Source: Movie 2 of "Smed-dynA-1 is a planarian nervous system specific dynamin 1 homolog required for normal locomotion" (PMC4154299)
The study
The authors identify dynamin homologs in the freshwater planarian Schmidtea mediterranea (asexual clone CIW4), knock each down by RNAi, and examine tissues, regeneration and behaviour. Dynamins are GTPases that pinch vesicles off the plasma membrane during endocytosis, including at synapses.

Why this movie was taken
It is one of a set of recordings comparing locomotion between control(RNAi) worms, smed-dynA-1(RNAi) worms and wild-type worms treated with the serotonin antagonist mianserin. Here one smed-dynA-1(RNAi) worm is filmed; such worms were fed dsRNA at least 12 times over several weeks. The view is a single grayscale panel with the worm bright on a dark background; no fluorescent marker is described. Frames are 0.2 s apart (5 per second), and the clock at top left runs from 0.0 to 51.0 s. Scale bar 1 mm.

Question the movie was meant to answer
How does a planarian move after smed-dynA-1 knockdown, in speed, path, head movement and body shape?

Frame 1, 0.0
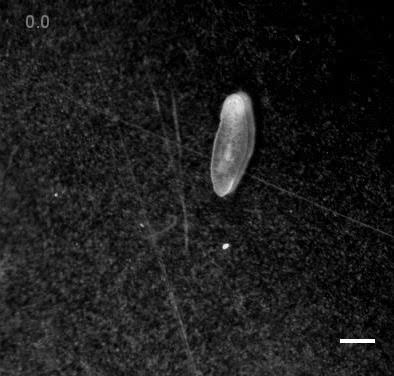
A planarian normally glides on its ventral epidermis, where dense motile cilia beat against secreted mucus and carry the flattened body forward at a steady pace. Body-wall muscle, in circular, longitudinal and diagonal layers beneath the epidermis, mainly steers, turns the head and sets body shape (PMC4744845), under control of the cephalic ganglia and paired ventral nerve cords. Work in planarians links serotonergic signalling to ciliary gliding, and worms whose cilia fail fall back on slower, muscle-driven inching (PMC4799839). Dynamin pinches off endocytic vesicles, so losing smed-dynA-1 could impair synaptic vesicle recycling, but also membrane turnover in epidermal, gland or muscle cells. The authors report that these worms mix cilia-driven and muscle-driven locomotion, and present this recording as a cilia-driven example; it cannot by itself say which tissue is affected.

At the start, this worm is short and broad, about 3.1 mm by 1.1 mm, with a slightly bowed outline. That suggests its longitudinal muscle is partly contracted. Such a shape need not be a defect: a control(RNAi) worm of the same study also starts contracted, at about 3.4 mm, and lengthens to about 4.5 mm once it glides. The bright, blunt end is probably the head, since a pale midline patch that may mark the pharynx lies nearer the other end, but I cannot make out the paired eyespots that are clear in the control. One frame cannot show whether it is moving.

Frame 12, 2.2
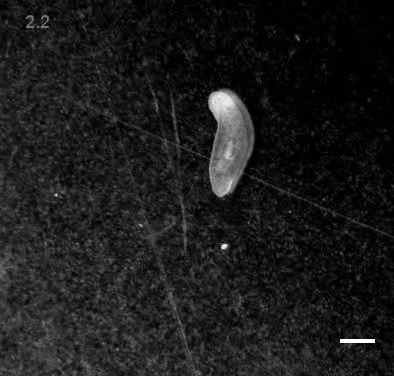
The worm turns its head without travelling. Over about the first second its front end lengthens by roughly 0.1 mm and narrows slightly, probably as circular muscle squeezes it. It then swings steadily to one side, carrying the head tip roughly 0.6 mm and leaving the body crescent-shaped. Longitudinal muscle is probably shortening on the concave side while the opposite side yields. The smooth, one-sided bend indicates that the anterior body-wall muscle can still contract in a coordinated way, so smed-dynA-1 loss has not abolished neuromuscular control, though the bend could still be slow or weak.

The tail stays in place. A control(RNAi) worm of the same study glides at about 1 mm/s, so at that pace this animal would already have covered some 2 mm. But the control, too, keeps its tail in place for about its first second while its front reaches out, so a stationary start is not in itself a sign of failed cilia. The worm may simply be exploring before it sets off; abnormal mucus, adhesion or ciliary beat remain possible. The active swing supports this end being the head.

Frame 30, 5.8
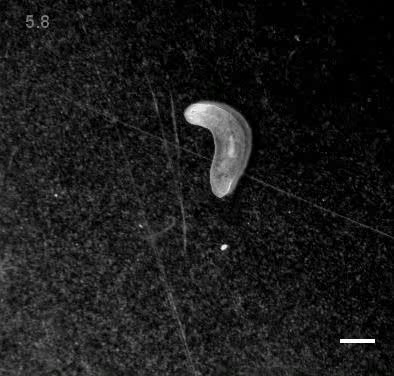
The worm holds its bend for about two seconds, with only a slight further head shift, then turns again with much more force. Between about 4.6 and 5.8 s the head tip sweeps roughly 0.9 mm toward the same side, and the bend deepens back into the mid-body until the head lies nearly at right angles to the trunk. The front also narrows slightly and extends, adding roughly 0.2 mm along the midline. Probably circular muscle squeezes the anterior body while longitudinal muscle shortens along the concave flank, so both layers still seem able to work together.

The tail stays in place, perhaps anchored by mucus or adhesive glands. By nearly 6 s the worm has moved its head but not its body. That fits a worm that holds its rear while it explores with its front, but also one that is trying to leave and is hindered by a stuck rear or weak ciliary thrust; cilia cannot be seen here, and a turn made by muscle says little about them. Nor does it show whether dynamin loss acts in nerve, gland or epidermis.

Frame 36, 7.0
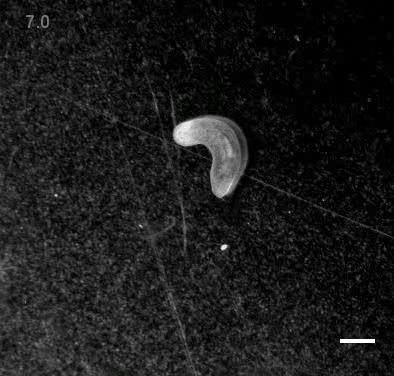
The worm now shortens while it keeps turning, reversing the anterior stretch of the previous bout. After a near-hold of about 0.4 s, the head tip sweeps a further 0.6 mm or so toward the same side and comes to point slightly back toward the tail. The head becomes broader and blunter, and the body loses roughly 0.3 mm along its midline. Longitudinal muscle is probably contracting on both flanks, more strongly on the concave one, while circular muscle in the front relaxes.

The tail tip remains in place, and the probable pharynx region is drawn about 0.2 mm toward it, so the trunk shortens as well as bends. In muscle-driven inching, the front typically grips after extending and the rear is pulled up. Here the front is pulled back instead, so this extend-and-shorten cycle yields no net travel. Poor front adhesion or a firmly anchored rear could explain that, but a deliberate turn remains possible.

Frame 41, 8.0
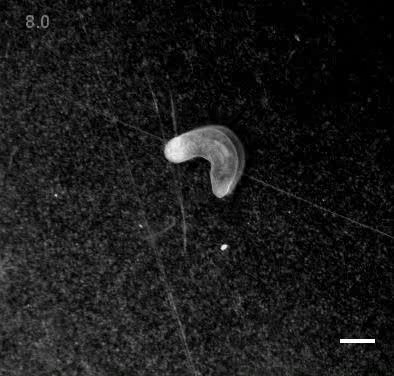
The worm now shortens its trunk behind the bend while its front reaches out again. The anterior body is carried about 0.3 mm toward the tail, almost parallel to itself, and the head tip also advances roughly 0.25 mm along its own heading, which turns only about 10° further. Total midline length barely changes, so one region lengthens as the other contracts. Longitudinal muscle is probably shortening the rear half while circular muscle squeezes the front. The head does most of this in the first 0.6 s and then nearly stops, a burst and pause like the earlier bouts and unlike the steady motion of ciliary gliding.

The tail tip still holds its place. A front that extends as the trunk shortens resembles part of an inching cycle, but the rear has not been drawn up. The muscle keeps reshaping the worm without moving it off its spot, though deliberate turning remains possible.

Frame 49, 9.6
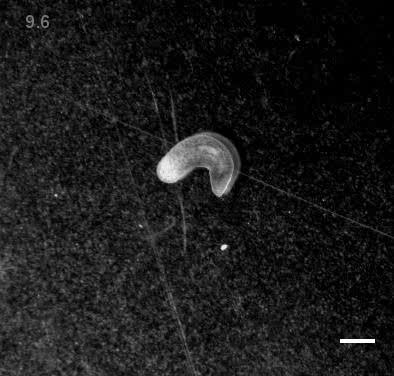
The worm keeps curling to the same side, and this time the turn runs almost steadily rather than as a burst and pause. Over 1.6 s the head moves about 0.6–0.7 mm, roughly 0.4 mm/s, turning its heading another 20–25°, so the body becomes an arch with the head and tail as its two limbs. The front broadens a little while overall midline length hardly changes, so one-sided longitudinal contraction, perhaps with relaxing anterior circular muscle, probably shapes the bend.

The outer curve sinks 0.1–0.2 mm toward the tail and the probable pharynx region moves with it, so the trunk joins the bend, yet the tail tip stays in place. The trunk now shifts at a nearly constant rate, close to 0.2 mm/s. The muscle could be sustaining a graded contraction, or the front could be gliding on its cilia around a curve set by muscle while the rear stays anchored. With the tail still fixed, the worm as a whole has not yet left its spot.

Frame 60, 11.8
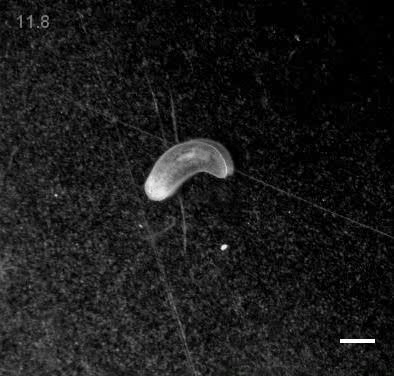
The worm now travels: its rear lets go and is drawn up behind the advancing front. For the first 0.8 s or so the tail tip stays put while the head moves forward, then between about 10.8 and 11.8 s the tail moves roughly 0.5 mm back up its limb of the arch. The tail becomes blunter and the bend opens, so longitudinal muscle in the rear is probably shortening. Head and trunk have each shifted about 0.5–0.6 mm, so the whole body has moved along its own curve.

The head and trunk do not wait for the tail: the head advances almost steadily at about 0.25–0.3 mm/s and the trunk at about 0.2 mm/s, before and after the rear lets go. Continuous advance of the front is what ciliary thrust would give, with muscle freeing and gathering a rear that had been anchored. A pull-up phase of muscle-driven inching could look similar here, and one release cannot decide between them. Either way the rear's grip is reversible, and the pace is only about a quarter of the roughly 1 mm/s at which the control(RNAi) worm glides.

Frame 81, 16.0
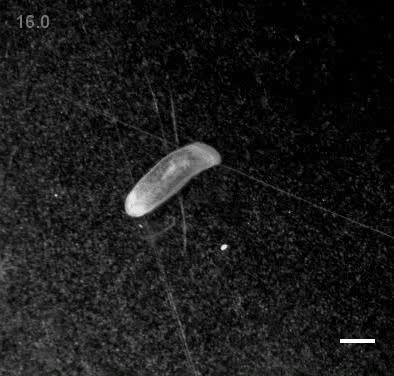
The worm finishes its first advance, then stalls as it uncurls. Until about 13.2 s head and tail advance together, roughly 0.4 and 0.5 mm. The tail then stops, while the head pushes on at 0.2–0.3 mm/s for another 0.3 mm or so, its front slightly narrowed, before stopping near 14.6 s. The body lengthens between a held rear and a moving front, probably with circular muscle squeezing the anterior body. The earlier shared advance of both ends is harder to explain by inching alone and fits weak ciliary thrust, at well below control gliding speed.

The arch opens and the head bends slightly toward the opposite side, so longitudinal muscle on the once-concave flank has probably relaxed while the other flank contracts. The worm can therefore end a turn and reverse it, arguing against a fixed one-sided contracture. From 14.6 to nearly 16.0 s head, trunk and tail all but stop together, so any ciliary thrust is off, balanced by adhesion or too weak to slide the body. Meanwhile the narrowed region behind the head widens and straightens, probably as circular muscle relaxes.

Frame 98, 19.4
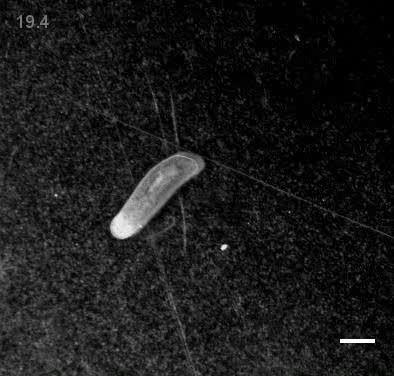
The worm sets off again, this time led by the rear. Over the first 1.2 s the tail moves forward about 0.3 mm while the head tip advances only about half as far. The tail then slows, and the head pushes on at roughly 0.2–0.25 mm/s, passing over a fixed speck, so this is true travel. From about 17.2 s the body lengthens by about 0.2–0.3 mm, its front first tapering and later rounding into a lobe behind which the body stays narrow. Longitudinal muscle in the rear probably shortens first, then circular muscle squeezes the front forward.

The trunk advances through both phases at 0.13–0.2 mm/s, covering about 0.6 mm in all, at least twice the change in body length. Inching between two fixed anchors would carry the worm no farther than its change in length, so weak ciliary thrust probably carries the body while muscle shortens and lengthens it; a contraction wave running along the trunk could also contribute. Speed stays well below control gliding. The head veers only gently, so the worm can move on without tight curling, and the stall at 14.6–16.0 s was a pause.

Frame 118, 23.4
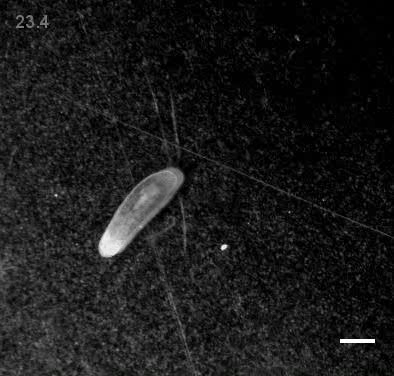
The worm repeats the same order of shortening and lengthening, now clearly a cycle. After a near-pause of the ends of about 0.6 s, the tail draws forward, about 0.4 mm by 21.4 s, while the head advances roughly half as far. The body shortens by about 0.2 mm and the narrow region behind the head fills out, probably as longitudinal muscle contracts and circular muscle there relaxes. From about 21.4 s the lead switches: the tail slows while the head tapers, pushes forward nearly 0.5 mm and regains most of the lost length, probably as circular muscle squeezes the front.

The two ends thus take turns, about 4–5 s after the previous tail-led start, which the control(RNAi) worm does not do: its length stays constant while it glides. But the trunk moves on at 0.1–0.2 mm/s throughout and covers about 0.7 mm, some three times the change in length, so the cycle alone hardly accounts for the travel. The simplest reading is slow ciliary gliding with a shallow muscle cycle on top, though a wave of contraction passing along the body remains possible. Repeated, ordered cycles suggest that motor patterning persists.

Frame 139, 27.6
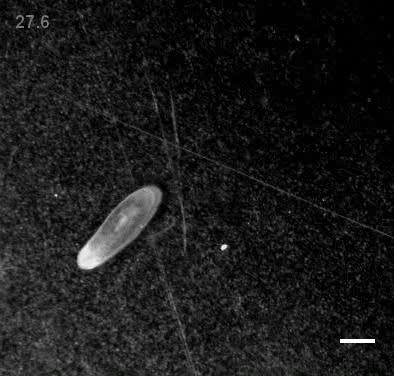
The worm completes another cycle, and its front slows while the rear is pulled in. Until about 24.8 s the head finishes its reach, advancing roughly 0.3 mm while the tail creeps about 0.1 mm, so the body lengthens by 0.2 mm or so. The head then rounds, perhaps by spreading against the substrate, and slows to about 0.1 mm/s. Between about 24.8 and 26.8 s the tail is drawn forward roughly 0.6 mm and the body shortens by about 0.3 mm, probably by longitudinal contraction. From about 26.2 s the head tapers and begins a new reach, probably as anterior circular muscle contracts.

The slowed, rounded head argues against a lasting failure of front adhesion, a possibility I raised at 7.0 s. This is the third tail pull, 4–5 s after the last, close to the frequency reported for muscle-driven peristalsis in this species (about 0.26 cycles/s, PMC6894859), so the muscle rhythm looks real. Yet the body changes length by only about 8%, and the trunk advances nearly evenly at 0.14–0.21 mm/s along an almost straight path, 0.9 mm per cycle. Weak ciliary thrust therefore probably still carries much of the travel.

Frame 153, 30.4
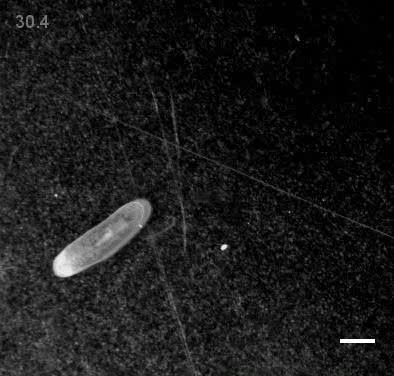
The worm extends into its next step and has started the tail pull again, so the muscle rhythm has kept its order and timing. Until about 29.4 s the head advances steadily at roughly 0.3 mm/s while the tail only creeps 0.1–0.2 mm, and the body lengthens by about 0.2 mm. A narrow zone forms behind the rounded head, probably where circular muscle is squeezing. Then the roles switch: the head slows by about half, the narrow zone fills out, and the tail moves forward about 0.3 mm in 1 s, probably drawn by longitudinal muscle. This fourth pull begins about 4.6 s after the last.

The probable pharynx region advances fairly evenly at about 0.2 mm/s while the ends alternate. A contraction wave passing through the trunk could smooth its motion, but weak ciliary thrust could too. The head also veers slightly and the trunk then straightens onto the new heading, so steering continues during inching.

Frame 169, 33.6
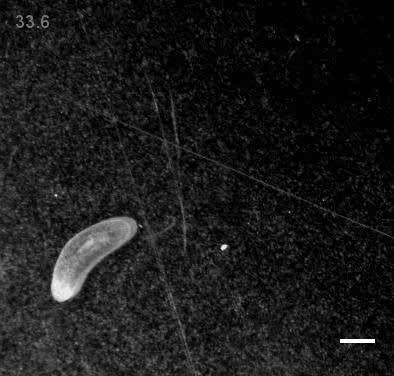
The worm finishes its tail pull and turns the next reach into a steering bend, so the same muscle cycle can go along with both travel and turning. From 30.4 to about 31.4 s the tail is drawn forward roughly 0.4 mm and the body shortens by 0.2–0.3 mm, while the head nearly holds at first. By 32.0 s the tail has slowed to a creep. The head then leads, swinging and reaching at 0.2–0.4 mm/s and regaining much of the lost length, until its heading has turned about 35°. Longitudinal muscle probably shortens along the concave flank while circular muscle narrows the front.

The bend forms ahead of the probable pharynx region, while the trunk behind largely keeps its old direction. Unlike the early pivots, this turn accompanies real travel, with the tail clearing a fixed speck and the trunk never stopping, though it slows from about 0.3 to 0.12 mm/s as the head swings. Ciliary thrust on a body steered by muscle would do this; the turn itself could be exploratory or a response to an unseen cue.

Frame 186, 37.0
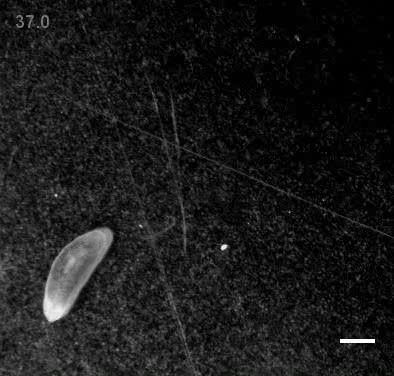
The worm carries its cycle through the turn and brings its rear onto the new course. Until about 34.8 s the head creeps at 0.1–0.2 mm/s, shifts slightly outward, against the bend, and becomes broad and blunt, perhaps spreading to grip. Between about 34.6 and 36.4 s the tail is drawn in roughly 0.5 mm along the trunk, while the midline shortens by about 0.2 mm and the trunk widens. Longitudinal muscle is probably contracting, with circular muscle relaxing. This pull starts about 5 s after the last, so the rhythm survives steering with little delay.

From about 36 s the head tapers to a point and reaches about 0.3 mm as the tail slows, probably as anterior circular muscle contracts. The bend opens as the concave flank straightens, so part of the turn is relaxed again. The trunk moves on at 0.13–0.24 mm/s throughout, about 0.7 mm in 3.4 s, and the head never fully stops. Travel thus again exceeds what so small a change in length could yield by gripping and pulling alone, and weak ciliary thrust probably adds the rest.

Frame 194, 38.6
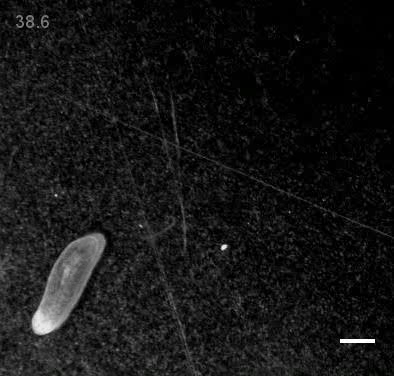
The worm extends into its next reach, then uses the same reach to steer back against its earlier turn. For the first 0.8 s or so the head pushes almost straight ahead, about 0.3 mm. It then rounds into a lobe and veers toward the formerly convex side. The midline lengthens by about 0.2–0.3 mm while the trunk narrows, probably as circular muscle squeezes and longitudinal muscle yields. Longitudinal muscle on the formerly convex flank probably now shortens just behind the head, leaving a slight S-shape, so the worm can steer both ways within a few seconds.

The head averages about 0.3 mm/s, while the tail follows at roughly 0.2 mm/s and then slows further, with no new tail pull yet. The trunk advances very evenly at about 0.2 mm/s, covering some 0.3 mm. So the body moves on without a visible rear pull during this half of the cycle, which passive drag from the reaching front or, more simply, weak ciliary thrust under the whole body could explain.

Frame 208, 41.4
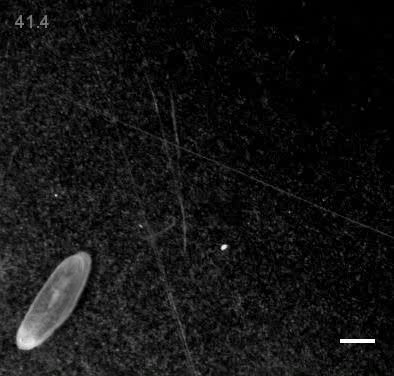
The worm ends its reach, pulls in its tail and straightens, so the length cycle persists after the steering reversal. Until about 39.6 s the head pushes on at roughly 0.3 mm/s while the tail follows at about half that, adding a little length. The roles then switch: by 40.4 s the head has slowed to 0.1–0.15 mm/s, the tail has been drawn forward about 0.3 mm and the midline has shortened by about 0.2 mm. Longitudinal muscle is probably contracting as the narrow zone behind the head fills out. This pull begins about 5 s after the last.

The S-shape disappears as the trunk falls into line with the head, leaving a nearly symmetrical spindle, so the flanks have probably returned to balanced tone. From about 40.4 s both ends advance together at around 0.2 mm/s with little change in length, and the trunk holds 0.2–0.27 mm/s throughout. Both ends moving as one is the mark of ciliary gliding, here at about a fifth to a quarter of control speed, although overlap between the end of the pull and a new reach could contribute.

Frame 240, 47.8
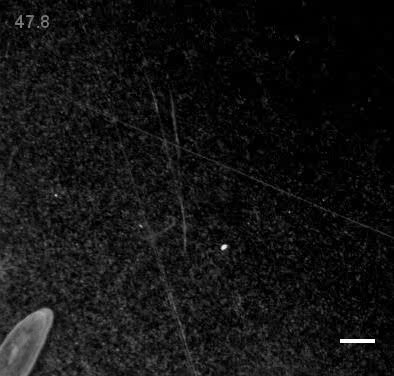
The worm keeps travelling nearly straight, now a little faster and with less distinct steps. Until 43.6 s the head advances at about 0.3–0.35 mm/s, slightly ahead of the tail, adding roughly 0.15 mm of length. This fits a reach, with circular muscle probably squeezing the body. The tail then speeds up from about 0.25 to 0.35–0.4 mm/s for some two seconds before slowing again. That is probably another longitudinal-muscle pull, about 4 s after the last. The head has left the field by then, so whether it held while the body shortened cannot be checked.

The tail never stops, and both it and the probable pharynx region cover about 1.9 mm in 6.4 s. That is roughly 0.3 mm/s, against 0.15–0.2 mm/s in earlier steps. Overlapping reach and pull phases could smooth the movement, but weak ciliary thrust now looks somewhat more plausible. The worm can sustain directed travel, though still well below typical wild-type gliding.

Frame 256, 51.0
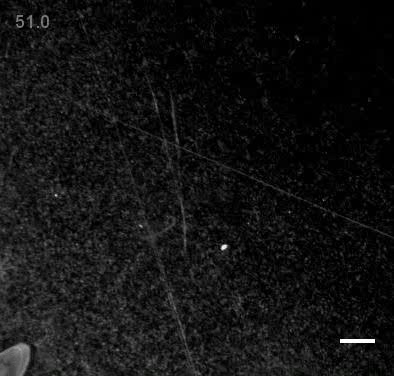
The worm pulls its tail forward once more as it leaves the field, so the muscle rhythm is still running. The tail first creeps at about 0.2–0.25 mm/s, then from around 49 s speeds up to roughly 0.5 mm/s, covering about 1.2 mm in 3.2 s overall. That surge begins about 5 s after the last one, and longitudinal muscle is probably shortening the rear again. With the front out of view, body shortening and front grip cannot be checked, so this tail speed may exceed the whole worm's.

The tail never stops, as expected if cilia keep the body sliding between pulls. Over the recording, this smed-dynA-1(RNAi) worm turned and paused, then travelled slowly, with a shallow cycle of shortening and lengthening laid over a trunk that kept moving. The authors count this movie as cilia-driven, and the steady trunk fits that, though some of the travel is probably made by muscle. Contraction, steering and rhythm survive. The likelier deficit is weakened rather than absent ciliary propulsion, whether from altered neural drive, epidermis or mucus.

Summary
A planarian normally glides on beating ventral cilia over mucus, while body-wall muscle steers. This smed-dynA-1(RNAi) worm moved slowly, probably on weakened cilia with a shallow muscle cycle on top. From 0 to about 10.8 s it bent its head repeatedly to one side until its body formed an arch, while its tail stayed anchored. Between 10.8 and 11.8 s the tail released and was drawn forward. The worm uncurled, stopped near 14.6–16 s, then travelled without its trunk stopping again. The head reached and the tail was pulled up in turn, every 4–5 s, through a steering bend of about 35° (30.4–33.6 s) and its partial reversal (37.0–38.6 s), until the worm was leaving the field at 51.0 s. Trunk speed averaged about 0.2 mm/s, rising to roughly 0.3 mm/s late. Each cycle changed body length by only 5–8%, yet the worm advanced about 0.7–1.3 mm per cycle, three to six times that change. Circular and longitudinal muscle probably drive the length changes; they do not easily account for all the travel. Contraction, steering and rhythm persist, while gliding is much slowed.

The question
The movie answers well for one animal: slow (about 0.2–0.3 mm/s once moving), with a stationary turning phase followed by a gently curving path. The head swings widely at first (0–9.6 s) and steers mildly later. The body is short, about 3.2–3.5 mm, and slightly alternates in length (compare 22.0 and 24.8 s). In the paper's other movies, a control(RNAi) worm glides at about 1.05 mm/s with a constant length of about 4.5 mm; another smed-dynA-1(RNAi) worm, shown as muscle-driven, changes length by 9–13% per cycle; and a mianserin-treated worm by 17–28%, advancing only one to two times its length change. The authors call the present worm cilia-driven, and it lies between gliding and inching. The frames from 19.4 to 41.4 s show this best; after about 43.6 s the head is out of view. Cilia are not resolved, so how much they contribute is an inference, and each movie follows only one or two animals.

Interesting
1. Tail pulls recur every 4–5 s, even during steering, near the 0.26 cycles/s reported for muscle-driven peristalsis in this species (PMC6894859), while the trunk keeps sliding. Cilia and muscle may be working together, as if weak thrust calls in the muscle gait, or a contraction wave may smooth the travel. I am fairly sure of the rhythm, less of the share of each. Imaging ciliary beat while tracking length, in dynA-1(RNAi) and mianserin-treated worms, would test it.

2. The tail stays fixed for about 10 s while the front bends, then releases within about a second. The control also holds its tail at the start, but only for about a second. Adhesive gland secretion or its release may be altered, or the worm may simply explore before leaving. I am sure of the anchoring, unsure of its cause. Detachment-force measurements and gland staining, compared with controls, could separate these.

3. The paired eyespots that are clear in the control cannot be made out here. The head is brighter than the trunk, but so is the control's, so brightness alone is not a defect. Loss of eye pigment or a regressing head could hide the eyes; glare from a bright head could too. My confidence in a biological cause is low. Colour brightfield imaging over the RNAi course, with eye and epidermal staining, would test it.

